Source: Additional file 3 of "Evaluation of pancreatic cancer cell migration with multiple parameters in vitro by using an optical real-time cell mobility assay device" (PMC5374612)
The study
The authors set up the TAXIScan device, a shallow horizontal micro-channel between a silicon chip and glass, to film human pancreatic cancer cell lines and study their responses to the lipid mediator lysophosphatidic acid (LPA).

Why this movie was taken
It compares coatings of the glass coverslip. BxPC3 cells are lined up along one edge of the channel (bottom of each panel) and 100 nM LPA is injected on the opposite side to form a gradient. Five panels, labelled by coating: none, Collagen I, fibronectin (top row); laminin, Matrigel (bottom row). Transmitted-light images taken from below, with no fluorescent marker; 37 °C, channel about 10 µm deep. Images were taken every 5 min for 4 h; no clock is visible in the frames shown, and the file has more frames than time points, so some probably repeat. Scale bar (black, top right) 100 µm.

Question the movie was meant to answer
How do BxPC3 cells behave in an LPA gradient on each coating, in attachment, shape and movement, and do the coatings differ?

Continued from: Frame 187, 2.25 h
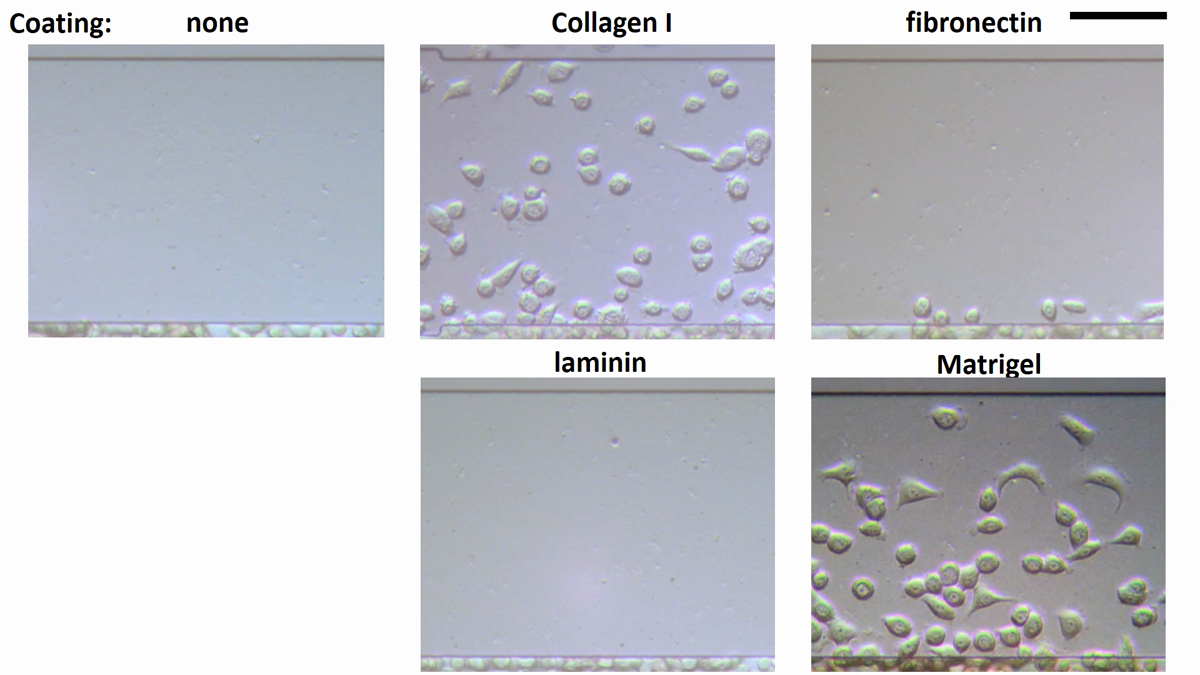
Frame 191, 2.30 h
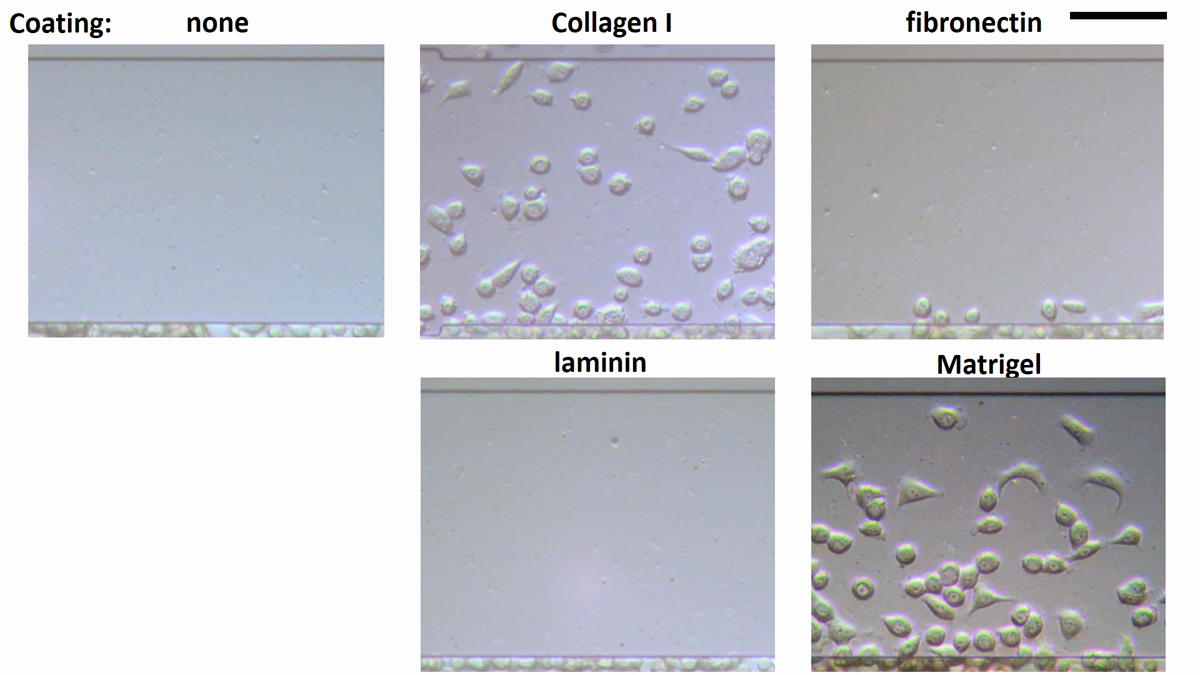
The BxPC3 cells show no change on any coating. Even the collagen I spindle's thin tail and the Matrigel cells' broad margins keep exactly the same outlines. Living lamellipodia normally remodel within a minute or so, and these cells changed shape at earlier steps. This is therefore almost certainly one 5 min time point shown again, not a pause in actin or myosin activity, and it says nothing new about the stalled Matrigel crescents or the compact cells on fibronectin.

The hold must not be counted as part of the slowdown on collagen I and Matrigel. That slowdown was already present in the real steps before it, where cells kept moving but gained little ground; those steps still cannot tell a flattened LPA gradient from polarity reset by collisions. The difference between coatings stands as before: cells are spread through the channel on collagen I and Matrigel, held near the lip on fibronectin, and absent from the channel on laminin and bare glass.

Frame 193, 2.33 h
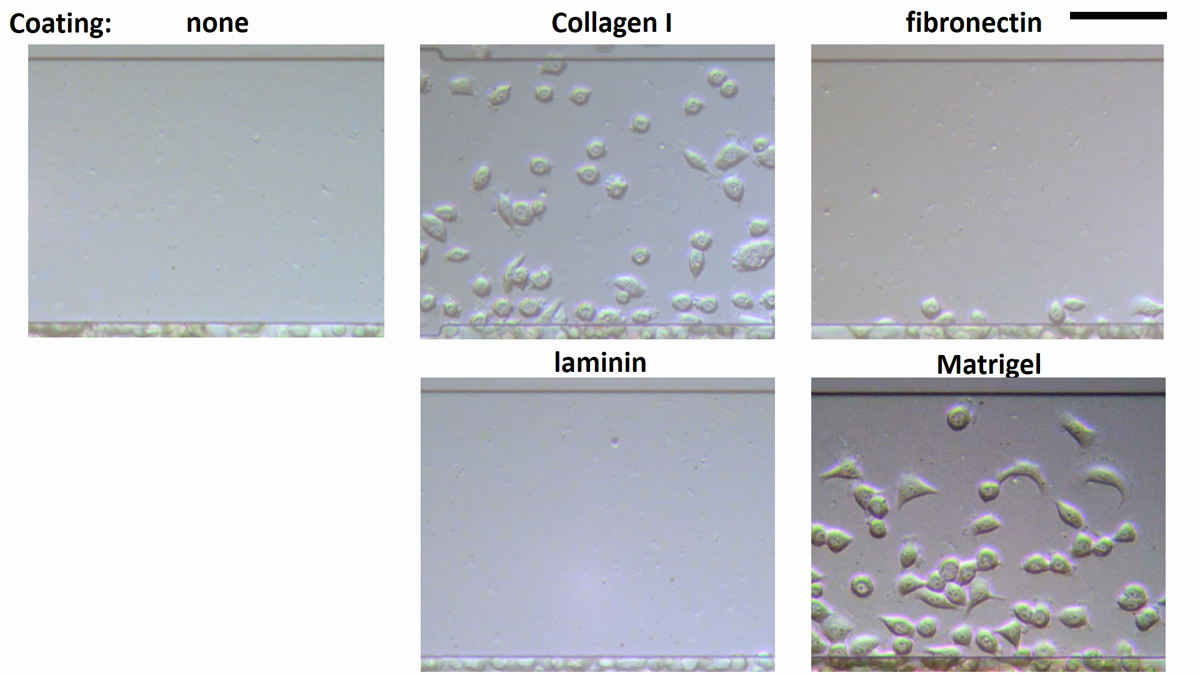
On collagen I, BxPC3 cells remain active, but much of their activity no longer carries them toward LPA. Near the LPA side, a spindle collapses into a compact cell around its rear end, shifting its body back about 20 µm, as if its front lost grip before its tail did. The thin-tailed spindle shortens and loses most of its tail, probably through myosin contraction and rear release, while its oval neighbour becomes angular with a ruffle facing LPA. One close pair separates. Movement in mixed directions fits the continuing loss of net advance, though it leaves the LPA gradient untested.

On Matrigel, the front cell rounds and shifts about 12 µm sideways, showing that it can release some adhesions, while its oblique neighbour and both crescents stay anchored. Farther back, another spindle shortens.

On fibronectin, lip cells change shape and jostle without entering deeper. On laminin, a cell or two cap over the lip without entering; bare glass remains empty.

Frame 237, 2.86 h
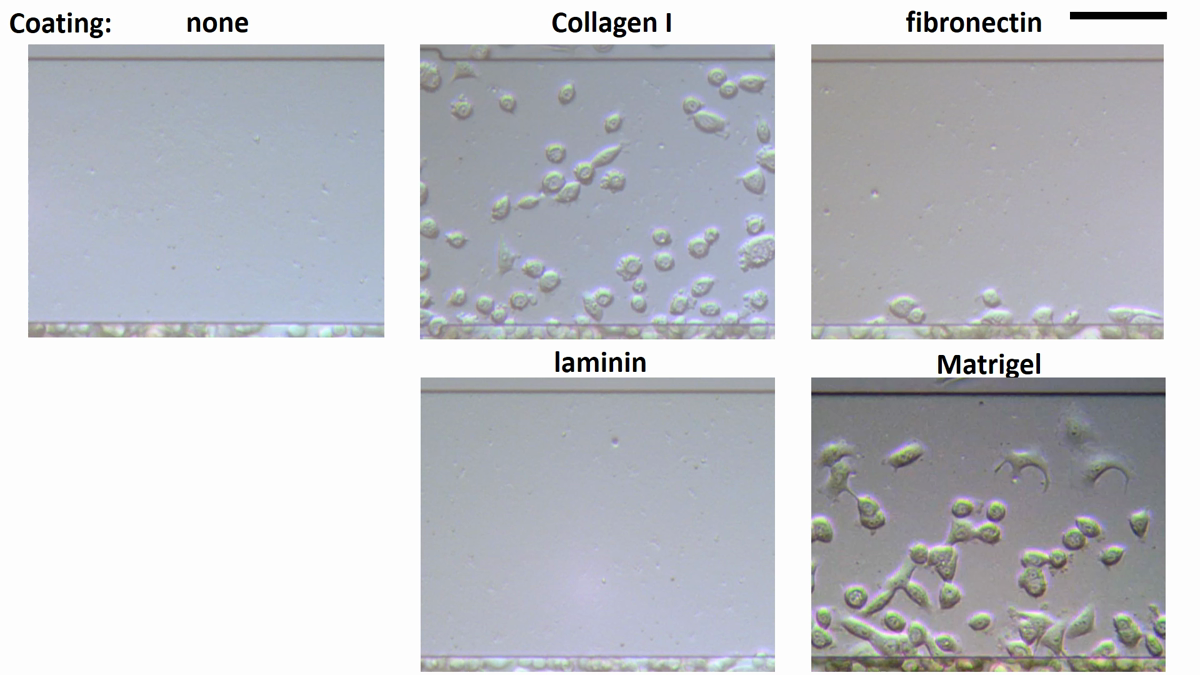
On Matrigel, the pace of BxPC3 cells now seems to depend on when their adhesions let go. The rounded front cell moves about 25 µm onto the LPA-side edge, leaves the channel and flattens beyond it, the first crossing I can follow on this coating. The triangular cell creeps forward, then abruptly compacts and ends about 35 µm nearer LPA, as expected if myosin tension finally freed its trailing corners. Both crescents and the oblique former leader instead flatten almost in place, probably because spreading outpaces release. Farther back, some neighbours stay joined by thin, stretched strands.

These are exceptions: on both Matrigel and collagen I, cells still shift about 1.3-1.5 µm/min, but their average advance toward LPA is close to zero. On collagen I, mid-channel cells gather into a loose, touching chain, and a long spindle shortens to an oval with little advance. Contacts or a weakening LPA gradient could both contribute.

On fibronectin, one cell stretches between two arms, one reaching about 45 µm inside, then drops back to the lip within a step, so its grip fails under its own tension. On laminin, up to three cells flatten over the lip and withdraw again, so they probe this coating without entering. Bare glass remains empty.

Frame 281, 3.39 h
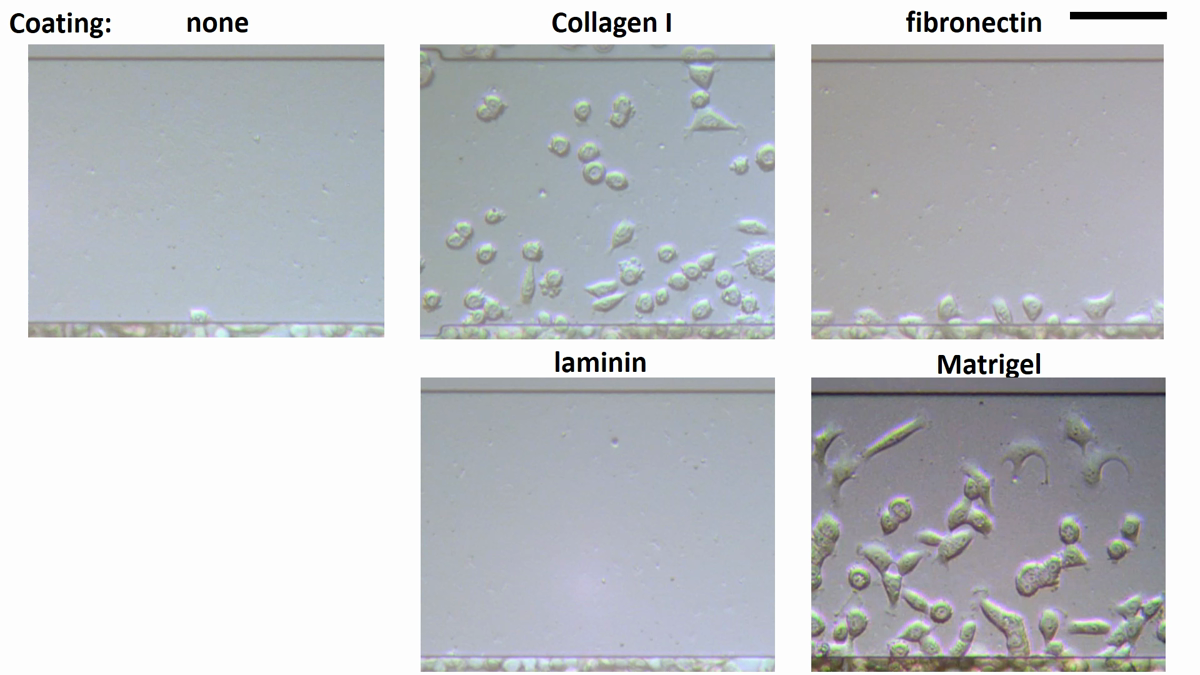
On collagen I, BxPC3 cells keep moving but no longer share a direction: bodies shift about 1.4 µm/min, while average progress toward LPA is near zero. The mid-channel chain breaks up; its leading spindle gains roughly 35 µm, rounds up with a knobbly margin and settles against a cell near the LPA side. Two other cells there converge into a touching pair, while a nearby rounded cell drifts about 20 µm back. Motility therefore persists, but polarity is probably less aligned. Contacts or a weakened gradient remain possible, since LPA was not measured.

On Matrigel, the cell that was triangular before it compacted now stretches obliquely to about 70 µm, its front reaching some 25 µm nearer LPA while its rear stays back, as if protrusion outruns rear release. The former leader and both crescents stay pinned, and several followers form touching groups.

On fibronectin, cells separate into tapered individuals but stay within about 30 µm of the lip. One compact cell with a flattened, slightly cornered front pushes just inside the channel on bare glass and stays there, so bare glass is no longer empty, though squeezing from the row behind could explain this entry. On laminin, two or three cells again cap the lip or extend a ragged margin about 10 µm in, then withdraw.

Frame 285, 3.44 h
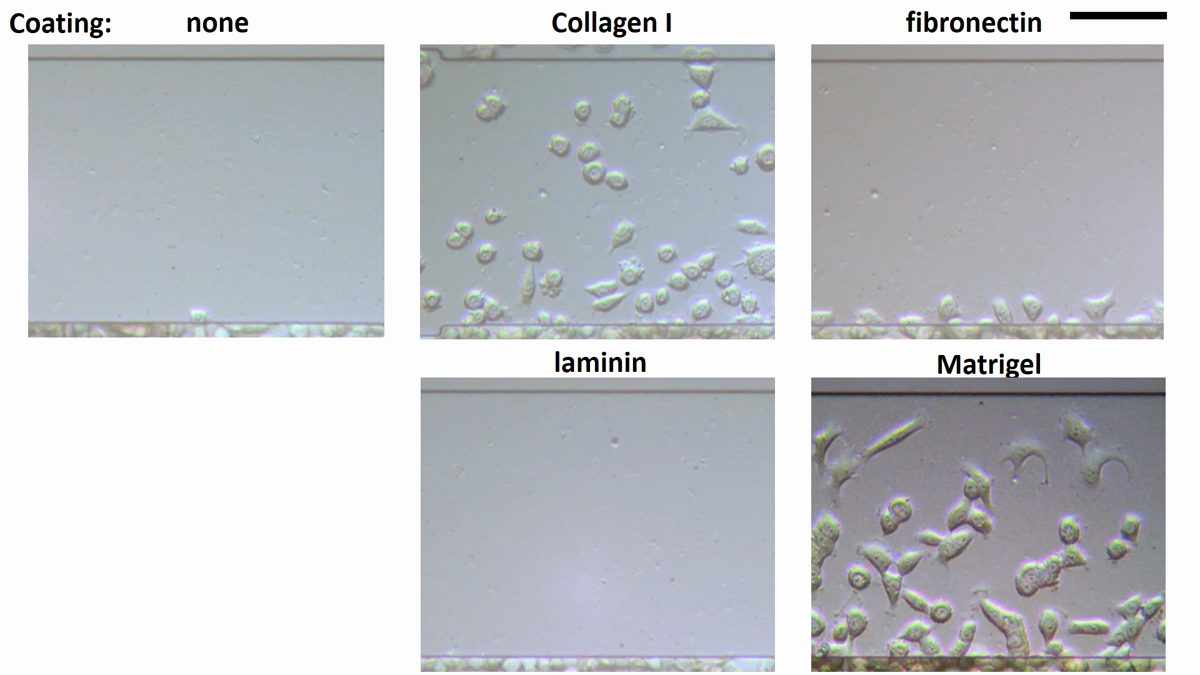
The BxPC3 cells show no change on any coating. Even the trailing arms of the Matrigel crescents and the knobbly margins of the collagen I cells, which should remodel within minutes, keep the same outlines. This is most likely the same 5 min time point shown again, so it is no evidence that migration has stopped or that the crescents are any more firmly anchored.

The lone cell just inside the channel on bare glass keeps its flattened front. It may have begun a weak attachment, perhaps to protein deposited from serum or by the cells themselves, although squeezing from the packed row behind could give the same shape. Its stillness here cannot decide between these, and a single cell at the lip leaves the difference between coatings intact.

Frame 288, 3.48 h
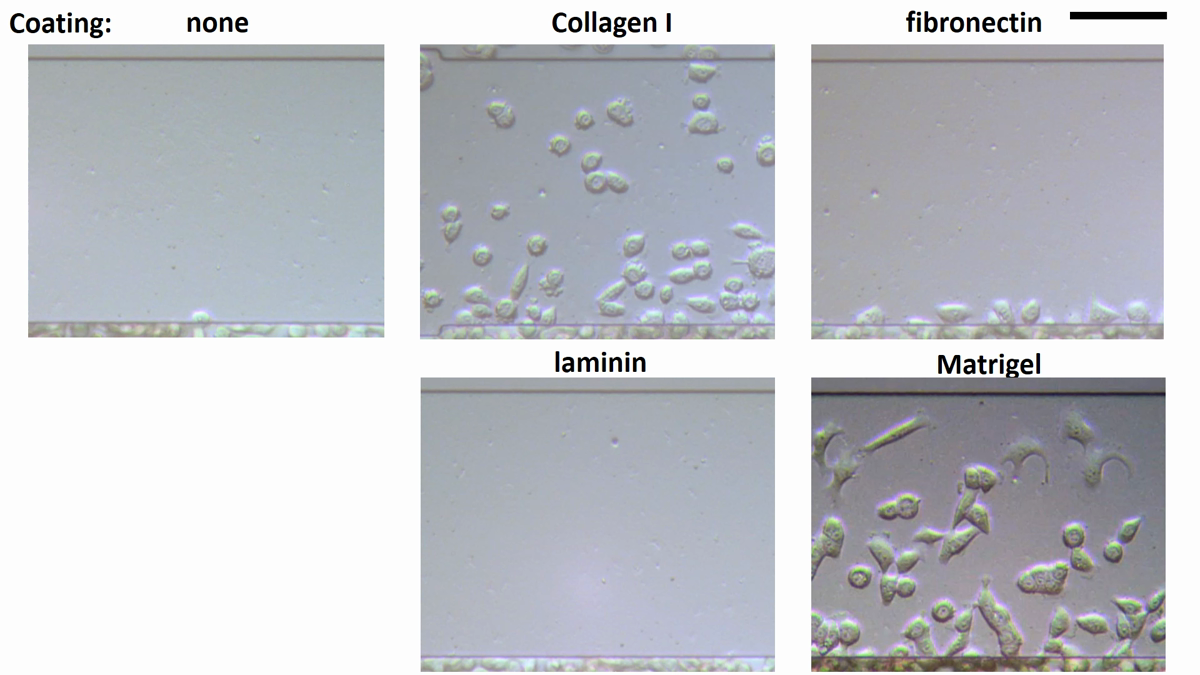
On Matrigel, BxPC3 cells now differ sharply in how readily they release. Both crescents and the long oblique cell near the LPA side keep almost the same outlines while cells behind them remodel, so with a new time point clearly shown, their anchorage is real. A spindle lets go of its round partner and compacts beside a neighbouring trio, as expected when myosin tension frees its rear. In the central chain, a draped, stretched cell shortens into a rounded doublet with its neighbour, and a knobbly chain tightens into a clump. Contraction and cell contacts, more than forward travel, dominate.

On collagen I, a broad triangular cell near the LPA side retracts its corners and compacts almost in place; others shift about 10-15 µm in mixed directions, some regrouping into pairs.

Fibronectin cells keep respreading at the lip, one flattening sideways, without advancing. The lone cell on bare glass becomes rounder and settles back toward the lip, favouring weak or passive entry over the attachment I suggested. Laminin remains empty.

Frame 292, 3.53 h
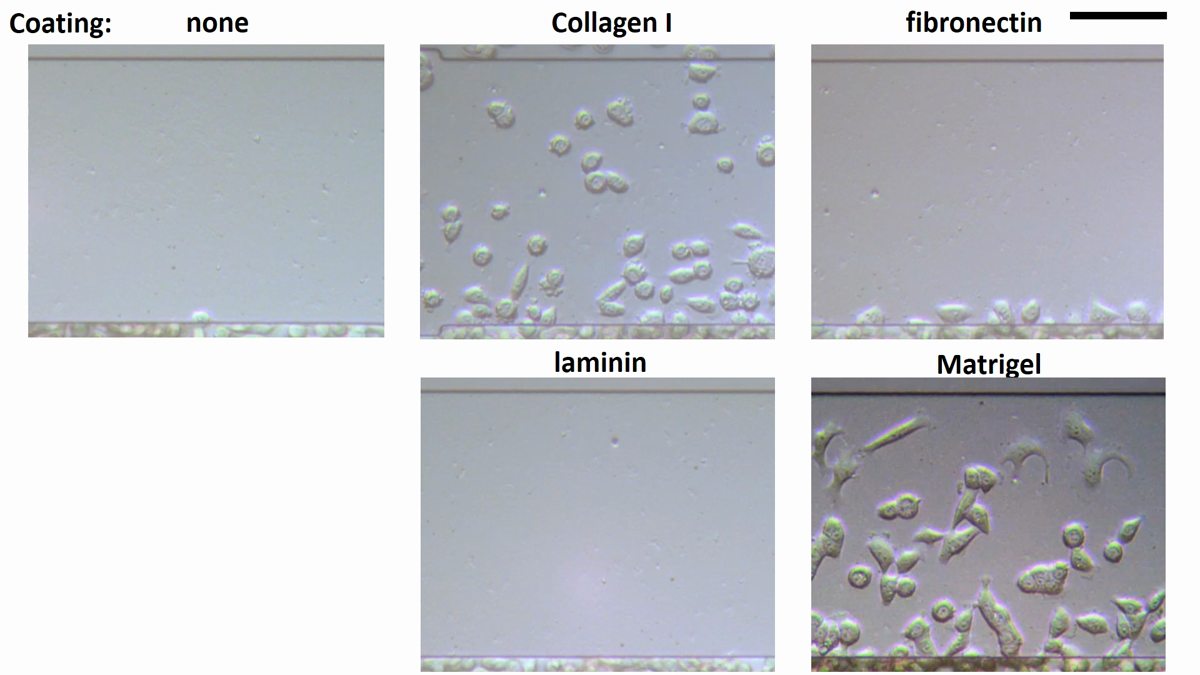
The BxPC3 cells show no change on any coating. Even the fine projection from the large, knobbly-edged body on collagen I, which is two cells that met earlier and now overlap, and the thin trailing arms of the Matrigel crescents keep the same outlines. This is almost certainly the same 5 min time point shown again, so it adds nothing to the evidence for anchorage on Matrigel or for the slowdown on collagen I.

The held view does show how differently the two permissive coatings leave the cells. On collagen I most are compact, and many are nearly round with short spiky or knobbly margins. On Matrigel several near the LPA side are flattened or drawn out. Compact cells probably have smaller, shorter-lived adhesions, which would fit the faster crossing by the collagen I leaders, though adhesions themselves are not visible here. The knobs could be membrane blebs or small ruffles; a still view cannot separate them.

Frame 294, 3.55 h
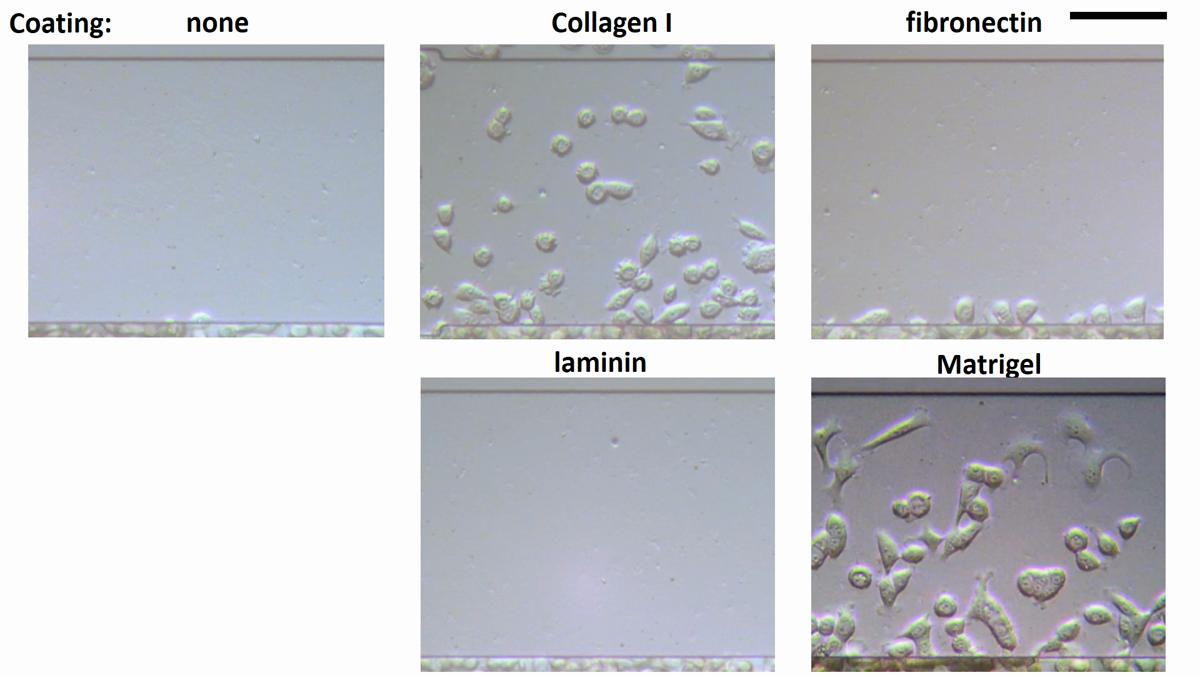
On collagen I, BxPC3 cells again trade shape and contacts for little forward progress. Near the LPA side, the two cells that had overlapped as one knobbly-edged body slide apart into compact, touching neighbours; they had met as separate cells, so this is regrouping and not division. Another overlapping pair nearby also becomes distinct. Close to the entrance, a long spindle disappears into the crowd as a compact cell, consistent with myosin contraction after one end lets go. Most others shift only about 5-10 µm.

On Matrigel, both crescents and the oblique cell again hold their outlines through a real time step, strengthening the case for firm anchorage. Behind them, the clump tightens into a smooth, indented mass, probably through cell contacts and cortical tension.

Fibronectin cells that had flattened at the lip compact without advancing, so their spreading remains reversible. On bare glass, a sliver of a second cell shows at the lip beside the first, but neither enters further. Laminin remains empty.

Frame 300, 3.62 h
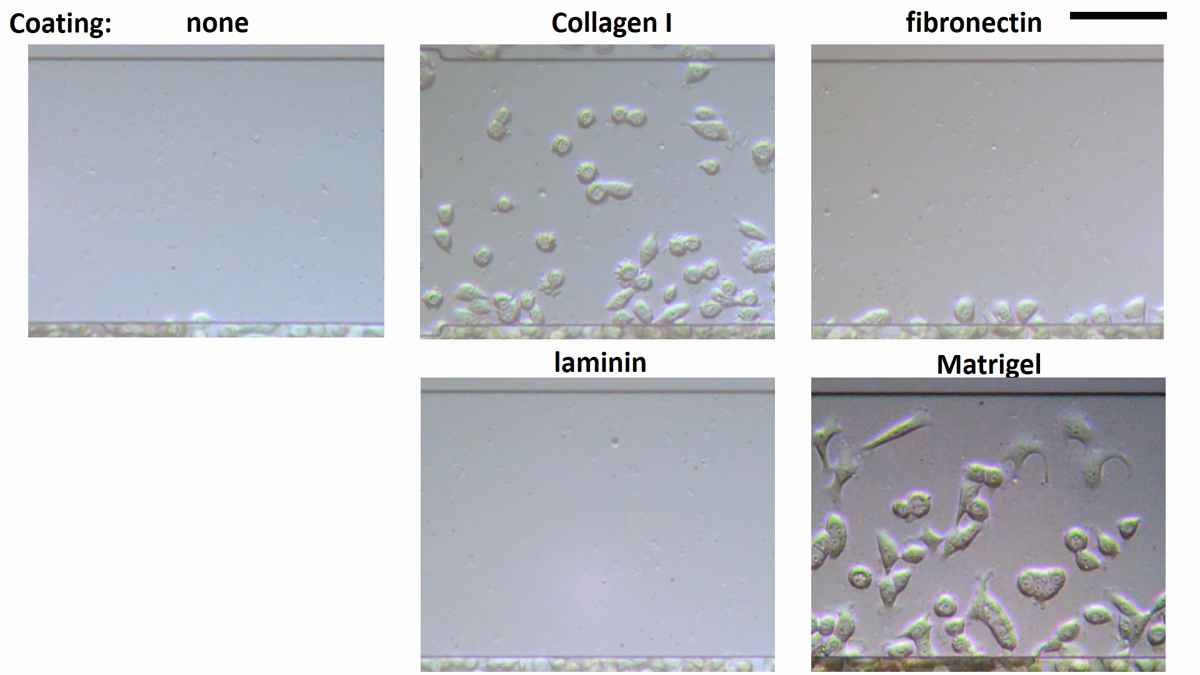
The BxPC3 cells show no change on any coating. Even the short spikes around the rounded collagen I cells and the thin arms of the Matrigel crescents, which actin turnover should reshape within minutes, keep the same outlines. This is almost certainly the same 5 min time point shown again, so it adds nothing about the firm Matrigel anchorage or the collagen I slowdown, and the two cells at the bare-glass lip cannot be called attached because they stay put.

The held view does show that cells on collagen I range from the entrance to the LPA side, with many still crowded near the entrance. A permissive coating therefore does not make every cell travel equally far. Later entry, contacts with neighbours or differences in polarity and adhesion turnover could each explain the spread, and a still view cannot separate them.

